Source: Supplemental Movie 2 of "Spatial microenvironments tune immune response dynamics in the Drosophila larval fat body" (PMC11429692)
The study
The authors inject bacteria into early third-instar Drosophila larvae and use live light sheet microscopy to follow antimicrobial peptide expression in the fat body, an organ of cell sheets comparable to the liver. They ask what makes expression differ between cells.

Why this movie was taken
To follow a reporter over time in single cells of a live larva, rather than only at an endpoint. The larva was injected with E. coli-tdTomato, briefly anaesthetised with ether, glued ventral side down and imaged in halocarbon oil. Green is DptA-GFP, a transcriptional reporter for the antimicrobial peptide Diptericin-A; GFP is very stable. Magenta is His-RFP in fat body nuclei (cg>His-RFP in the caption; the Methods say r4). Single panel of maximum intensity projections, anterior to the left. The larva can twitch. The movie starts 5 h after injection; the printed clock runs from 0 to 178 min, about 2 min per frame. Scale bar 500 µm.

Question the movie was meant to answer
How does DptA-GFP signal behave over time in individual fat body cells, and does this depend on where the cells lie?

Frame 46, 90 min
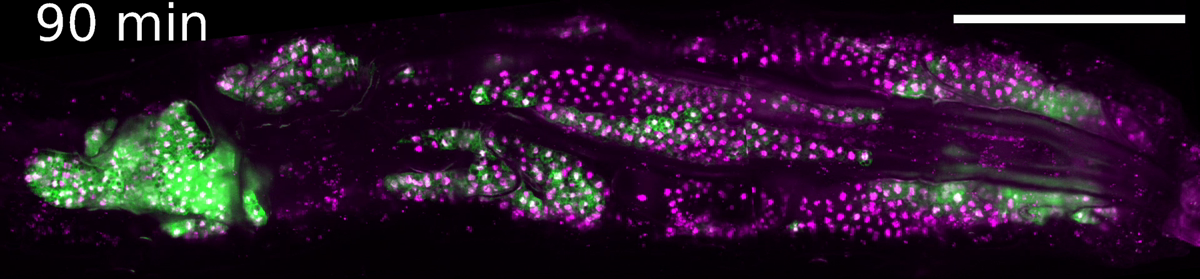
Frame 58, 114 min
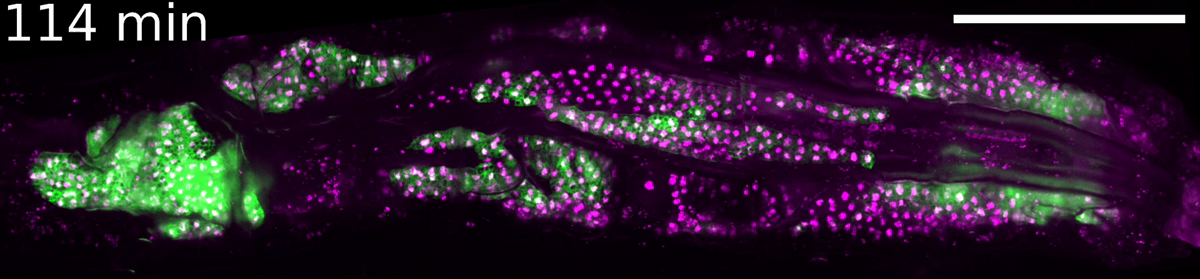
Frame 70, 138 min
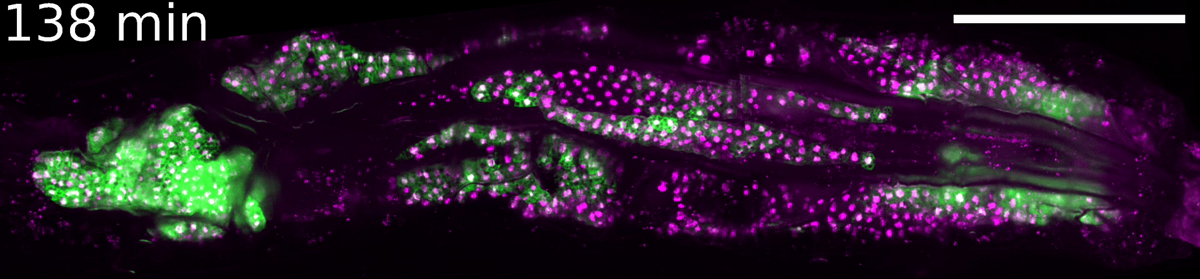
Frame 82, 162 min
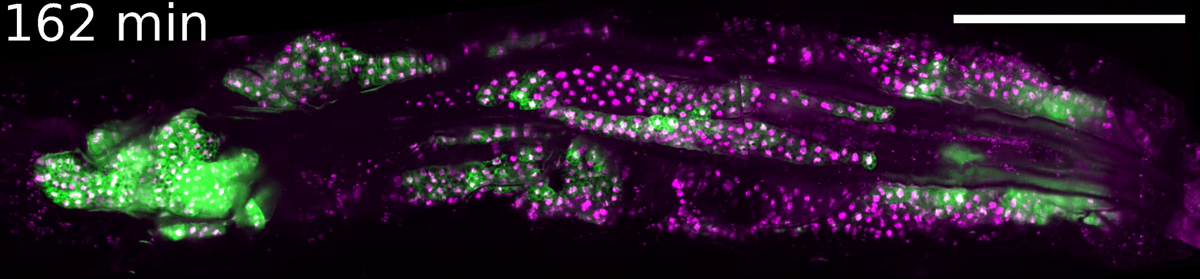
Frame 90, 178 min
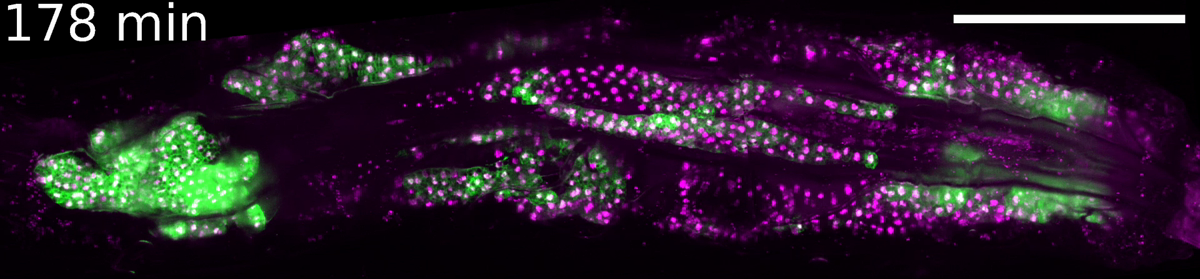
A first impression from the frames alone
A sharply bordered block of fat body cells stays almost DptA-GFP-negative between two responding stretches of the same ribbon. Seen: a group of cells with strong His-RFP keeps almost no reporter to 178 min. Cells ahead of it, cells behind it and the partner ribbon beside it all turn positive. The border is stable, and no neighbour recruits the block. Strong His-RFP makes simple loss of depth or a general failure of expression less likely. Inference: these cells may have low PGRP-LC, high Pirk, high PGRP-LB or another competence difference, or they may be shielded from haemolymph flow or bacteria. A contiguous silent domain suggests a regional or clonal property rather than independent noise in each cell.

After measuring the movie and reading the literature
A silent patch inside a responding fat-body lobe
In one infected fly larva, a block of 21 neighbouring fat body cells made almost no immune reporter during a three-hour movie while most cells ahead, behind and in the partner lobe lit up, a finer-grained case of the weak middle-dorsal response that the authors already describe.

The larval fat body answers bacteria unevenly: front and rear lobes make much antimicrobial peptide, the middle dorsal lobes little. The reader noticed something finer, a block of cells in one middle-dorsal ribbon that stays dark while its surroundings turn green.

What cannot be tested comes first. The movie is a flat projection that ends at 178 min, without raw stacks, lineage marks or stains. So the depth of the block, its later fate and its cause remain open.

The block itself is there. All 21 of its cells end below 16 display units, against 2 of 18 ahead, 4 of 32 behind and 4 of 51 in the partner ribbon. Silent cells are neighbours more often than chance gives: 50 pairs, against at most 38 in 5000 shuffles. The edge is one to two cells wide. Block nuclei are as bright as their neighbours and at least as sharp, and the block lies off the stitching seam.

Three measurements temper this. The block is slow rather than wholly silent: its rate rises late to 0.026 units per minute, against 0.10-0.25 around it, and 9 of 21 cells climb. Tissue behind the block is more crowded and hazier, so overlap may sharpen that border; the front border shows no such difference. And the other time-lapse larva, Movie 3, has patches of responding cells but no all-silent group of even 12 neighbours, in 112 and 102 cells. The block is therefore a finding in one larva.

The best reading is a local patch of low production rate within a lobe already known to respond weakly. The paper shows that middle-dorsal lobes stay low when the peptidoglycan receptor or active Imd is overexpressed without infection, and that the heartbeat is not needed for the pattern. This weakens low receptor and shielding as causes for the lobe; neither was tested for the block. Body-axis position alone does not explain it, since 12 of 13 partner cells at the same level respond. Late onset remains a serious rival. A clone is possible but unmarked.

The paper prints the dark area in Fig 3A without comment and plots middle-region rates from zero upward, pooled over two larvae and without position in the lobe. Fig S5 covers the anterior only. Weak middle-dorsal expression is known; the bordered, one-sided patch is an unremarked detail. Raw stacks, longer imaging and more larvae with lineage marking would decide whether it is a true domain.

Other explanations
1) Late onset (25%): block rate rises from 0.001 to 0.026 units/min, and 9 of 21 cells rise late. The late rate is still 4-10 times below its surroundings, but the movie ends too soon to separate delay from low rate.
2) Geometry, overlap or depth (10%): the stretch behind has closer nuclei (10.0 vs 11.8 px) and more red haze (38 vs 30 at frame 90; 34 vs 22 at frame 1), so a second layer may sharpen that border. Against: the stretch ahead has the block's haze (28 vs 30) yet 16 of 18 cells are positive, and block nuclei are sharp and bright. Not excluded without stacks.
3) Shielding from flow, bacteria or peptidoglycan (5%): untested here. At lobe scale, the U-shape persists without heartbeat and under infection-free receptor overexpression.
4) Low PGRP-LC: untested here; disfavoured at lobe scale by overexpression and by similar PGRP-LC-GFP in anterior and middle, which the authors call weakly quantified. High Pirk or PGRP-LB: untested.
5) Clone or lineage patch: a possible source of the best reading; no lineage mark.
6) Failed tissue, bleaching or seam (under 5%): disfavoured by strong red and by location.

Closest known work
PMC11429692 (opened; source, nearest): same larva and lobe. Same: weak, variable middle-dorsal DptA with rates down to zero, set downstream of the receptor. Left as new: a 21-cell, sharply bordered near-silent block inside one ribbon, and the mismatch with the partner ribbon. PMC12885378 (opened, passages; PLoS Genet 2026 version of the same study): same findings; mentions clusters of active cells in general and EcR patchiness; the block is not described in the passages read. Search hits not opened: PMC10179514 (NSD and AMP levels), PMC3724876 (PGRP-LA), PMC11391275 (lineage tracing in salivary glands); their abstracts do not describe silent fat body patches.

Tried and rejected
First crops missed the block and showed the partner ribbon. First tracking script failed on a frame index and was rerun. Depth or dim-marker explanation: disfavoured for the anterior border, only partly for the posterior one. Smooth gradient: Moran is 0.60 with the block but 0.02 (p=0.26) in the flanks alone, with few cells. Equal silent group in Movie 3: not found. Permanent silence: not supported, since 9 of 21 cells rise late. Three literature searches beyond the one that found the source paper gave no report of such patches.

